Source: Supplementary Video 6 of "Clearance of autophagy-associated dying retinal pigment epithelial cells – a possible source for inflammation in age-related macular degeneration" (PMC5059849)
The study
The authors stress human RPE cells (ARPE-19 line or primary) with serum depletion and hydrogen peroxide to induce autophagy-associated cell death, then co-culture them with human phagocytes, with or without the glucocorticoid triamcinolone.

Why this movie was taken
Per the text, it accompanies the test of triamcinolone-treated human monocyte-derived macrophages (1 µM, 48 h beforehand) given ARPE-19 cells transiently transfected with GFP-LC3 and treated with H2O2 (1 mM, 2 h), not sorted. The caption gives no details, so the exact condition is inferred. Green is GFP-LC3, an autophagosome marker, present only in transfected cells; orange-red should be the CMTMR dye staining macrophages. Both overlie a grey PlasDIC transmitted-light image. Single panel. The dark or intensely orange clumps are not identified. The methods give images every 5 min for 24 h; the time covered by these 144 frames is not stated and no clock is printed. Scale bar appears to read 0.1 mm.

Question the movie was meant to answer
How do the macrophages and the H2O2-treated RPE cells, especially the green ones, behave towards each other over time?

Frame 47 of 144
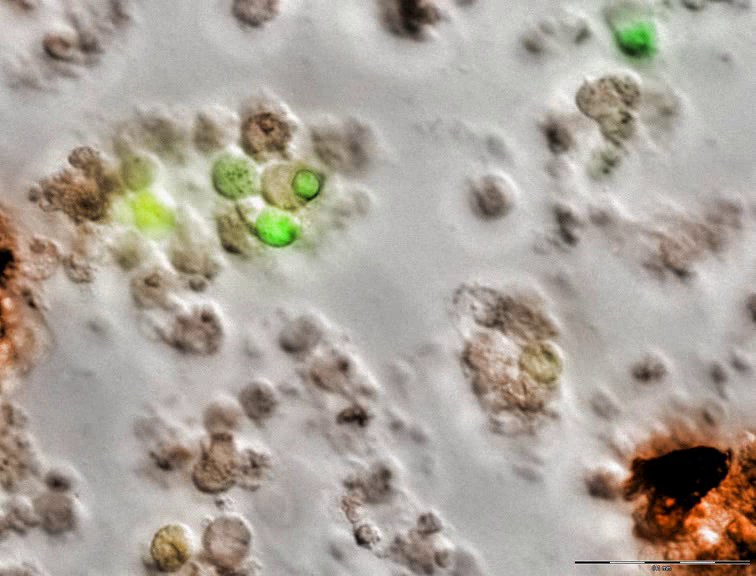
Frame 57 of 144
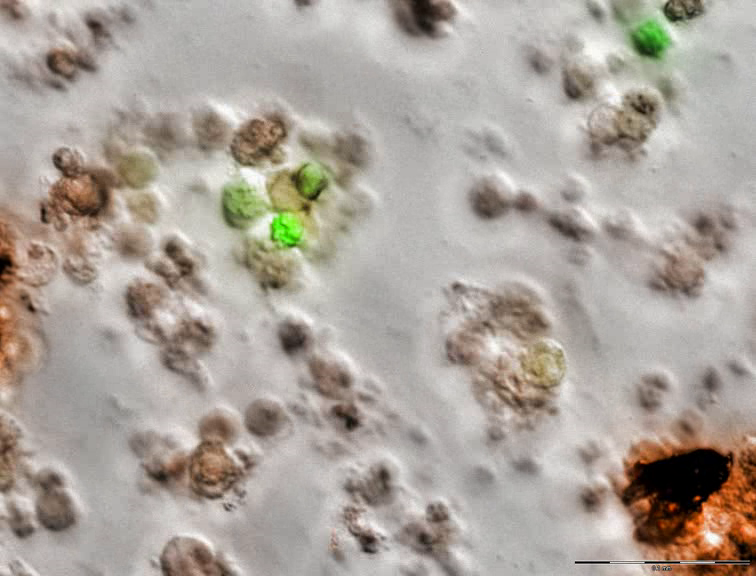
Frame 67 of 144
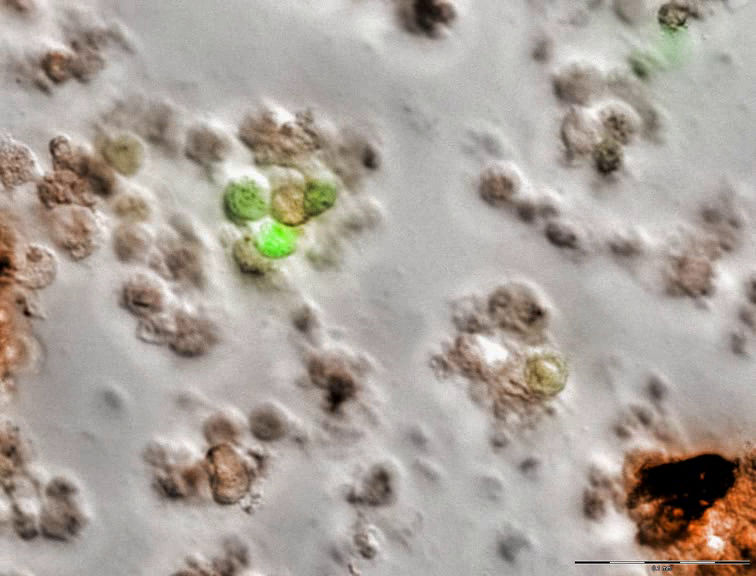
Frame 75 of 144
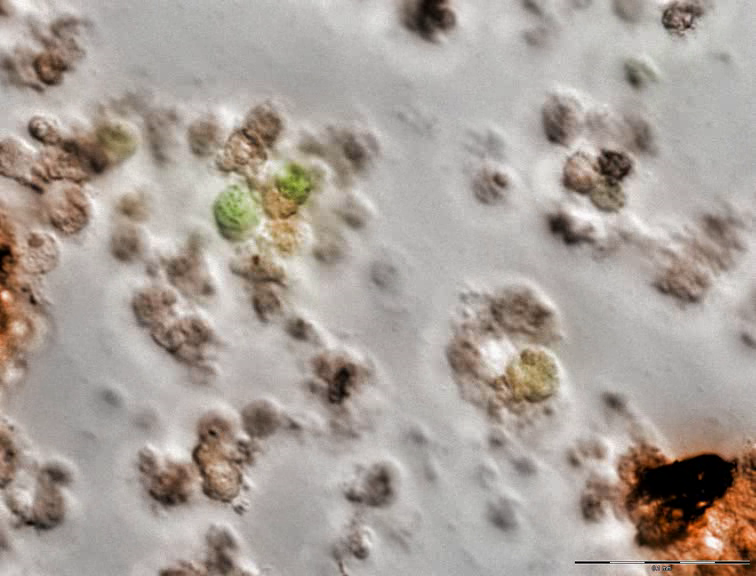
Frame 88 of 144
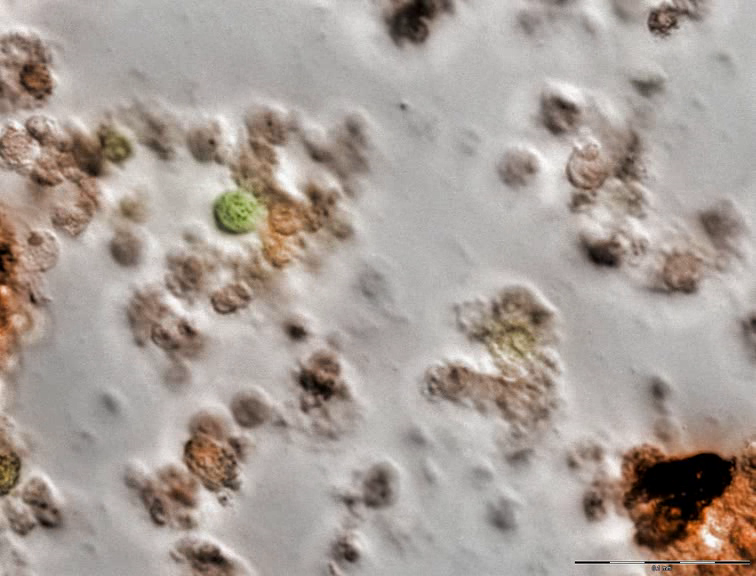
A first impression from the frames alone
GFP-LC3 cells empty abruptly, one after another, after a long quiet period and without visible capture. Seen: for about the first 50 frames no bright GFP-LC3 cell empties. Four then lose most of their signal within about two frames each, near frames 51, 62, 73 and 85, leaving a pale remnant, a haze or nothing. No phagocyte gains lasting GFP. Established: soluble protein escapes quickly when the plasma membrane ruptures, and uncleared dying cells can progress to secondary necrosis. Inference: the usual end for these targets is delayed lysis rather than phagocytosis, which would release inflammatory contents despite nearby macrophages. The near-even spacing is intriguing but rests on four events.

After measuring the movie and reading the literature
Green dying cells abruptly lose their glow
In a movie meant to show macrophages eating stressed retinal cells, four green-tagged cells each lose their glow suddenly, as do many in two sister movies; leakage through a failing membrane is the likeliest reason, but nothing in the movies tests it directly.

The deciding tests are missing: no dye reporting membrane failure, no acid-stable tag, no z-stack and no macrophage-free control. In this movie, the two substitutes I could measure did not support lysis. No cell clearly swelled before losing its signal (one of four rose about 20%), and no green pulse appeared around any of the four. Leakage is therefore an inference.

Cells that die without being cleared eventually lose membrane integrity. The first reader saw four GFP-LC3 RPE cells empty abruptly and proposed delayed lysis rather than phagocytosis. The step losses are real in 4 of 4 cells, with half-loss at frames 52, 63, 74 and 86. Three fall within one to two frames; the upper cell takes about seven. Neighbours stay bright and sharpness does not jump, so bleaching and display changes do not explain them. In one of four, the left cell, a pale outline stays in place, which argues against uptake or drift. The upper cell is blurred near the edge and may partly leave focus. The pressed cell slides over an orange clump and may be taken up.

Two parts of the description fail. The early period is not quiet: the left cell had dimmed by nearly half by frame 30, and a central lobe by frame 25. And a phagocyte may gain GFP: the last green cell is overlapped by orange cells from about frame 103.

Abrupt loss recurs in both sister GFP-LC3 movies opened: 19 of 21 flagged drops passed a check, and 8 of the 19 came before frame 50. Neither the lag nor the even spacing repeats. Green area grew before loss in 6 of 18 measurable cells, and 3 of 4 cells viewed closely put out a green lobe before fading. The fourth faded among touching macrophages.

Membrane failure remains the likeliest reading for the left and central cells, at about 60-65%. Lysing macrophages drop GFP minutes after becoming permeable, and H2O2-treated ARPE-19 cells become PI-permeable and release HMGB1, reportedly without swelling. Mechanism, the role of macrophages and inflammatory effect are untested; 'usual end' is too broad.

The paper cites this movie for enhanced engulfment, measured by flow cytometry, and concedes a minority of necrotic cells. It does not describe these losses in the passages and figures opened. The useful caution is modest: disappearing GFP is not by itself evidence of either clearance or lysis.

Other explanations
1) Uptake and acid quenching of GFP: left and central about 15% each, pressed about 40%, upper 10%. For: orange cells adjoin the central and pressed cells; a Video 7 loss occurs among touching macrophages. Against: left cell's outline stays in place with no phagocyte seen over it.
2) Macrophage-inflicted damage leading to leakage (about 20%; overlaps the main explanation). For: contact before loss. Against: a Video 7 cell fades with no clearly attached macrophage, although its dark body is unidentified and could be one. No phagocyte-free control.
3) Leaving focus or floating off: upper about 35% (blurred, near the edge, slow, area widening), others about 10%. Against: stable local outline for the left cell.
4) Bleaching or display scaling: under 3% for the steps, plausible for gradual early dimming.
5) Phototoxicity as the trigger: not testable.

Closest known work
Nearest: PMC5682879 (passages opened): pyroptotic mouse macrophages lose cytosolic GFP precipitously, 4-5 min after Sytox Blue influx. Same: abrupt single-cell GFP loss. Differs: cells, death route, permeability dye present, swelling measured.
PMC3877549 (passages opened): H2O2/tBHP kills ARPE-19 by necrosis with PI entry and HMGB1 release. Same: cells and stress. Differs: no phagocytes, no single-cell loss traces seen in the passages.
PMC8720079 (passages opened): dextran flux in secondary necrosis of L929 cells. Differs: cells, probe, trigger.
PMC6412543 (passages opened): related RPE-macrophage assay; states uncleared cells progress to secondary necrosis. Differs: no lysis time-lapse in the passages.
PMC5752838, PMC11024195, PMC7612538: search openings only.
Left as new: only the timing of abrupt GFP-LC3 loss in RPE targets within macrophage co-culture (4 cells here, 19 in two sister movies), mechanism untested.

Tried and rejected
Swelling before loss in the main movie: first inferred from half-maximum area, withdrawn after the fixed-threshold test. Outward green release: no ring increase in 4 of 4. Bleaching, global focus and display steps: rejected for the step losses. A shared 50-frame lag: 8 of 19 verified sister losses came earlier. Regular spacing as biology: four events, post hoc, and sister losses are scattered. Two flagged Video 5 drops (cells 3 and 16) failed the local-sum check and were dropped. Automatic tracks of the central, pressed and last-green cells merged early, so early traces there were not used. Late green background in Video 3 not used: dye release and display change cannot be separated.

